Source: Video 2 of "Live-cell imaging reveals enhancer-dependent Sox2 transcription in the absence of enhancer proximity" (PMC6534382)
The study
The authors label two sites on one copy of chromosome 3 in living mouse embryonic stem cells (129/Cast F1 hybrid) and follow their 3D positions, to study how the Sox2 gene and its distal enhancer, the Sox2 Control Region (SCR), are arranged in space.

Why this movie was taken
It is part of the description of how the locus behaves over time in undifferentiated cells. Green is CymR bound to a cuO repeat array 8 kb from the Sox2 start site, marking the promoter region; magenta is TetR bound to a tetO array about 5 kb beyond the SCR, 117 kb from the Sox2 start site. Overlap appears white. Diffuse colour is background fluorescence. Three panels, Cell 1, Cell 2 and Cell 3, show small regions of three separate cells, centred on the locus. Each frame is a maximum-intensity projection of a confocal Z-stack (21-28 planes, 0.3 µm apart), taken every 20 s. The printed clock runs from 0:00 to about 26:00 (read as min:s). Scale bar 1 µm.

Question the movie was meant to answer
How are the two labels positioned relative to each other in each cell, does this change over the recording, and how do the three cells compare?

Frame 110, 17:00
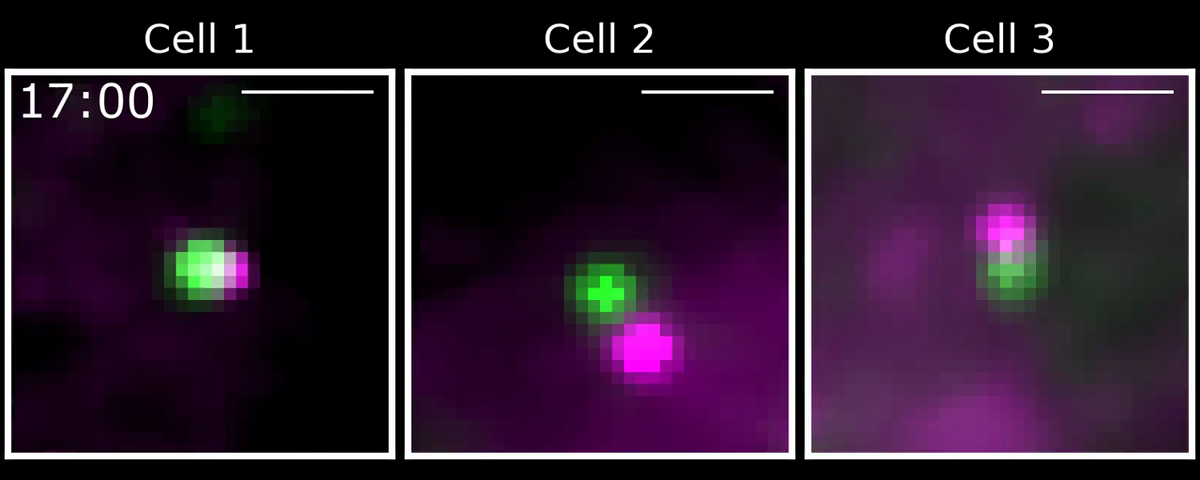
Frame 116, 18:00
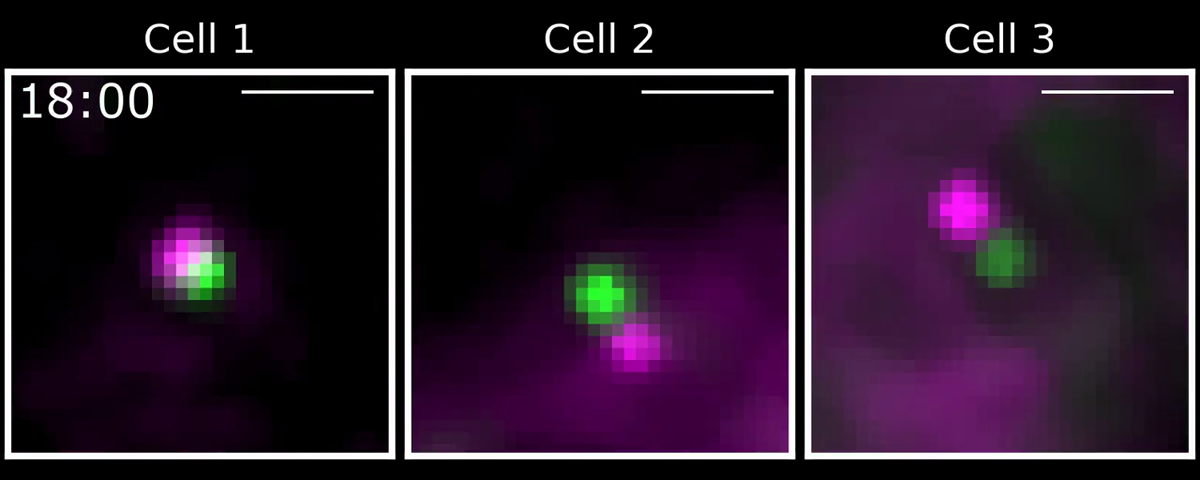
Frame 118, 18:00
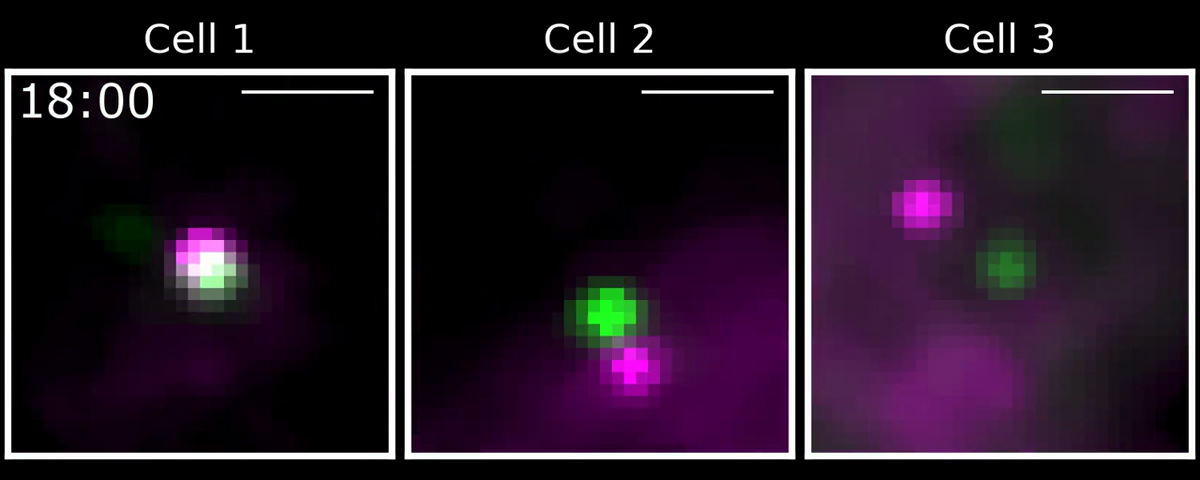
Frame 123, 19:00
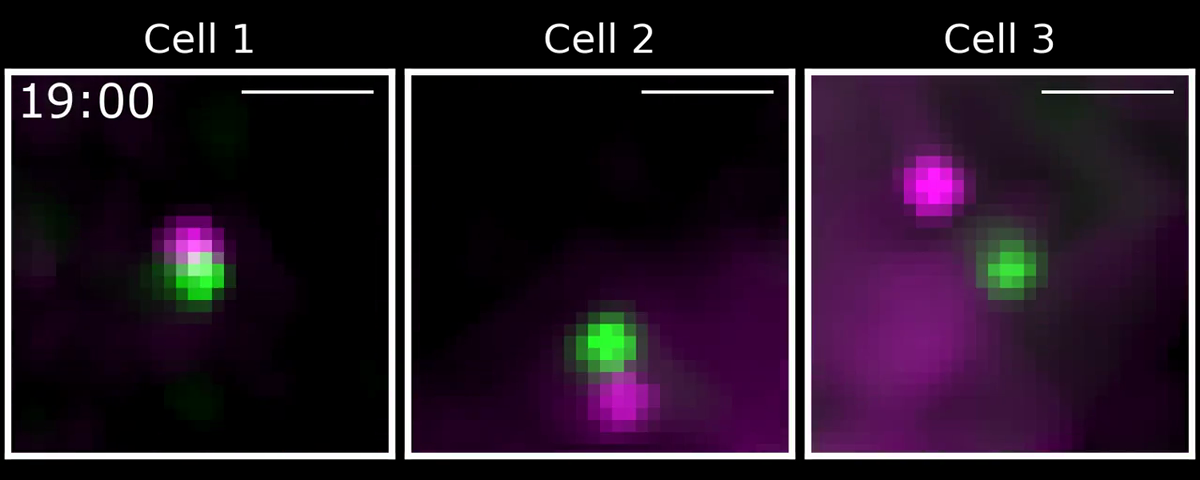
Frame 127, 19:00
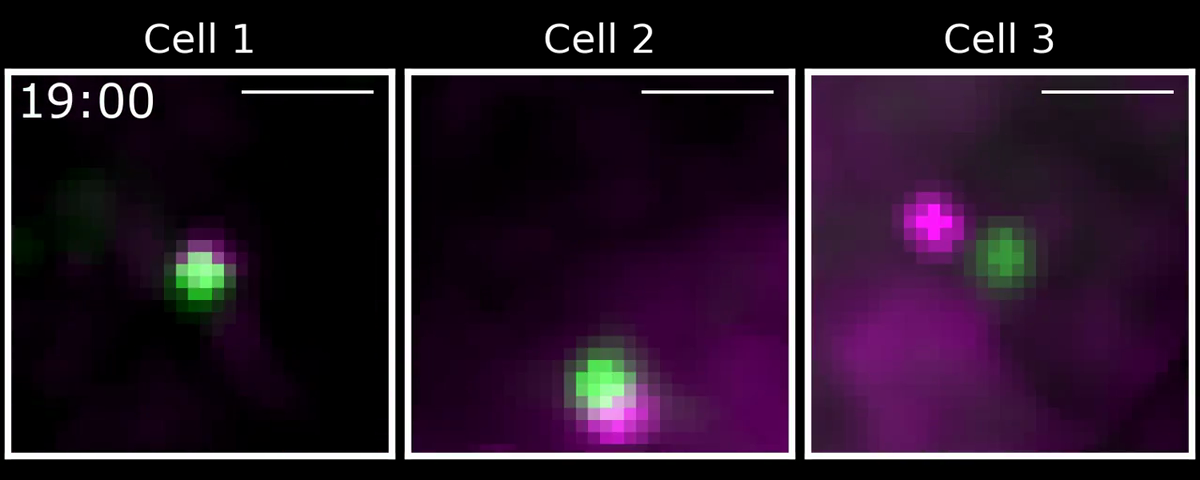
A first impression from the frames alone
One locus leaves its compact range, stays wide open for about five minutes and then collapses in a single step. Frames and notes: Cell 3 is mostly at 0.15-0.35 µm before 18:00. It then opens to about 0.8 µm, peaks near 1.2 µm around 22:00, and never fully recoils until late in 23:00, when it drops from about 0.8 to 0.35 µm in one 20 s step. Both tags stay single and TetR stays bright and sharp, so a dim CymR cannot create the gap. Knowledge: a chance stretch of a flexible fibre should relax as quickly as its ordinary fluctuations, which in this cell lose memory in tens of seconds. Extrusion at about 0.1 kb per second is too slow to explain the final step alone. Inference: the locus switches between long-lived states, through tethering and release, local decompaction, or loss and regain of a loop. That one locus does this within one recording means compactness is not a fixed property of the cell.

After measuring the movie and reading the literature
A gene–enhancer pair springs apart, then closes
In one stem cell, two marked sites beside a gene and its enhancer moved far apart for about five and a half minutes and came back together within about a minute; this was seen once, and the source paper already plots the same cell in 3D and calls its changes large and abrupt.

The first reader saw one Sox2 locus open wide for about five minutes and then shut. It is there, once, in 1 of 4 loci tracked. The file holds 80 distinct time points, each shown about twice. In Cell 3 the tags sit a median 0.24 µm apart until 17:40. They then stay between 0.47 and 1.20 µm for 17 consecutive points (18:00-23:20) and drop from 0.80 to 0.33 µm in the next 20 s. Both tags remain single, discrete spots. The spell is not flat: it dips to about 0.5 µm midway.

This is not new. The paper plots the same cell in 3D in Figure 4A, with both peaks and the return. Its legend says Cell 3 shows 'large, abrupt changes in distance', and the text describes extended conformations and sharp transitions. The 3D trace rules out mere tilting into depth, although there the fall looks spread over a few points.

Is it a switch between long-lived states? The deciding tests, a hidden-state fit of many 3D traces against a slow polymer, cohesin depletion and a flanking tag, could not be run. Four one-state Gaussian models not fitted to the spell never reached its peak in 20,000 simulations each; a model fitted to the whole trace did in 0.1%. A two-level fit beats a one-level one. Much speaks against a clean switch. The cell was chosen as extreme, the spell wanders, and the population histogram has one peak. The closing step alone is within reach of ordinary steps. Pre-spell memory lasts about a minute, longer than the reader assumed, and the paper reports memory beyond 20 minutes. Slow, heterogeneous motion is therefore the likelier reading. Loop loss alone fits poorly, since the distal state in PMC9729113 averages 0.29 µm. Anchoring or nuclear reshaping is untested.

Neither other movie opened repeats it. Video 5 stays at 0.20-0.61 µm and Video 1 stays close by eye. Control-pair cells in Figure 4B also exceed 1 µm, so wide separation is not special to the promoter-enhancer pair.

One caution: Cell 3's colours are exchanged between the movie and Figure 4A, while Cell 2 clearly agrees. Uneven fading weakly favours the figure; which version is wrong is inference. Distances are unaffected, but claims about which tag moved or stayed bright may be reversed.

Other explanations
(a) Distinct stretched state held by anchoring, or a pull from nuclear reshaping: about 15%. For: a two-level fit beats one-level on the whole Cell 3 trace (BIC -227 against -214; scan statistic 19.6, null 95% 10.5, 0 of 388 bootstraps); the axis is steady; a diffuse bright body and the nuclear edge shift nearby. Against: the cell was chosen as extreme, n=1, the null was Gaussian, and the link with nuclear shape was not measured. (b) Loss and regain of a cohesin loop, or local decompaction: about 15%. Against loop loss alone: distal-state mean is 288 nm in PMC9729113, far below 0.75-1.2 µm, though at another locus. (c) Chance tail of a one-state Gaussian: under 5% as tested. In its favour: very slow memory alone gives a run this long in 3% of traces, and a model fitted to the whole trace gives the run with the peak in 0.1% (circular). The closing step alone is not diagnostic: a population Gaussian with mixed memory gives a step of 0.53 µm or more in 2.4% of traces, and the paper's step histogram has a thin tail past 0.5. (d) Artefact (tilt, dim tag, tracking, repeated frames): under 5%. (e) Unresolved sister chromatids: about 5%; doublets were excluded by the authors. The remainder is unassigned.

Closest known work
PMC6534382 (opened; the source): same cell, same event, plotted in 3D and described as abrupt. Left over here are only the duration, the Gaussian-model comparison and the colour exchange. PMC9729113 (opened, passages): two-state hidden Markov fit of two-tag distances, proximal 149 nm and distal 288 nm; same idea of switching, but between contact and no contact. PMC12695666 (opened, passages): human TAD anchors, proximal states lasting 6-19 min, fully open states rare; similar timescale, opposite kind of state. PMC10462181 (opened, passages): Sox2-SCR with ANCHOR tags, large cell-to-cell heterogeneity but stable distances over short recordings; counts against such spells being common. PMC10643137 (search abstract only, not opened): NuRD decompacts chromatin, rare fast-diffusing enhancer state; a lead only.

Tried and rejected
Repeated or spliced frames: duplicates are regular playback of 80 time points. Dim tag or focus loss: both spots are discrete with similar widths throughout. Tilt into depth: the 3D trace agrees. One-state Gaussian models: four never gave the peak; the circular whole-trace fit gave run plus peak in 0.1%. A 180-degree rotation in place of a colour exchange: rejected, because the haze stays at lower left while changing colour. The first reader's 'TetR bright, CymR dim' is unsafe because of that exchange, and 'memory of tens of seconds' is too short. A first attempt to track Video 5 ran out of memory and was rerun.

